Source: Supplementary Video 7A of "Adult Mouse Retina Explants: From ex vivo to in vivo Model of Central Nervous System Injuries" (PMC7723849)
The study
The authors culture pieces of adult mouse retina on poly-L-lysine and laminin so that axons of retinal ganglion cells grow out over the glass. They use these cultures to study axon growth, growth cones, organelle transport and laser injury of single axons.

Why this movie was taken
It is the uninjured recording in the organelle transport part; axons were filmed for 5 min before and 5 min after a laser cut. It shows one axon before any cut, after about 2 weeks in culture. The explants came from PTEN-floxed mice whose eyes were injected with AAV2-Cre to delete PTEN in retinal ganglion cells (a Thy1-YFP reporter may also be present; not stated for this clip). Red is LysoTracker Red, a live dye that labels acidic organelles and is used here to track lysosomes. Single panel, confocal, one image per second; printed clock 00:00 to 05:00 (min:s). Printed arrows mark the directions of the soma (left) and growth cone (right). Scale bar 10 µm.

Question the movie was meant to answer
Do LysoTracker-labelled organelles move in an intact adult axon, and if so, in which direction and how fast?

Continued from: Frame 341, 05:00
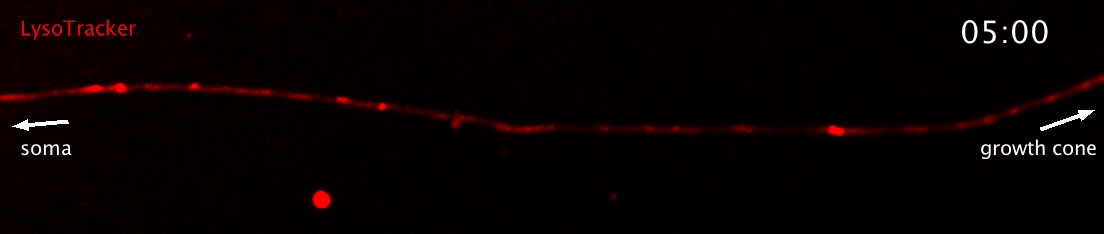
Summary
This regrown adult retinal ganglion cell axon uses one shaft as a two-way route for acidic organelles, probably dynein-driven toward the soma and kinesin-driven toward the growth cone. Both directions are active from 00:00. One bright organelle moves somaward until 00:23 with a brief reversal and a 2 s halt. Another moves outward about 14 µm by 00:06 and then stays within about 2 µm of that spot to 05:00. A dim one appears to run outward across nearly the whole view at about 3.6 µm/s (00:01–00:29), passing cargo coming the other way and both held organelles. A weak organelle beside the shaft remains docked throughout.

From 00:30, somaward organelles dominate the traceable traffic, with clear outward runs at 01:25–01:34 and 04:57–05:00 and a few short reversals. Somaward cargo runs, halts and restarts, and neighbours change speed independently, favouring control at each organelle. At 01:37 the stalled outward organelle captures a somaward one and becomes a two-lobed cluster, yet others pass it (01:01, 03:23, probably 03:05, 03:50 and 04:40). Late in the movie, somaward organelles gather, pause and separate beyond the bend.

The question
Yes, LysoTracker-labelled organelles move in this intact axon, in both directions, and the movie answers this clearly for movement and direction. Traceable somaward runs (more than a dozen) outnumber clear outward ones (four). Most runs lie between 1 and 3 µm/s; outward runs are among the fastest (about 3–4 µm/s), and one somaward burst reached 4 µm/s (00:28–00:31). Other organelles creep below 0.5 µm/s or stay still for minutes. For comparison, published averages are 1.5–1.7 µm/s for outward LAMP1 vesicles in hippocampal axons (PMC7478246) and about 1.9 µm/s, up to 5 µm/s, for retrograde endosomes in another neuron preparation (PMC4674899). One image per second lets bright organelles be followed closely, but identities remain uncertain where spots meet or are dim. The whole field brightens at 02:40, so early and late brightness cannot be compared. This is one axon, and LysoTracker does not distinguish lysosomes from other acidic organelles.

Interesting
First, one shaft site holds an outward organelle from 00:06 to 05:00, captures a somaward one at 01:37, and recoils repeatedly by up to 1 µm, while other cargo crosses it, sometimes within a second or two and sometimes after several. It could be an elastic tether, perhaps to ER or mitochondria, or balanced motors. I am confident of the hold and the capture, less of the cause. Imaging those organelles and microtubule ends together, then depolymerising actin, would test this.

Second, several somaward organelles halt within about 1 µm of the same place near the soma side (01:10, 01:32, 01:47, 02:20 and 04:46), where a faint spot sits throughout, although others run straight through. A local pausing site, such as a microtubule end or a resident organelle, is a guess; labelling microtubule ends and mapping pauses over longer recordings would test it.

Third, the docked organelle sits about 0.5 µm off the shaft's line while traffic passes both ways. The recording made after the cut shows what appears to be the same axon with this organelle still in place, and the drawn axon outline widens on that side, which supports a small swelling or stub. Its function is a guess. Membrane labelling, cathepsin probes and electron microscopy of the same axon would help.

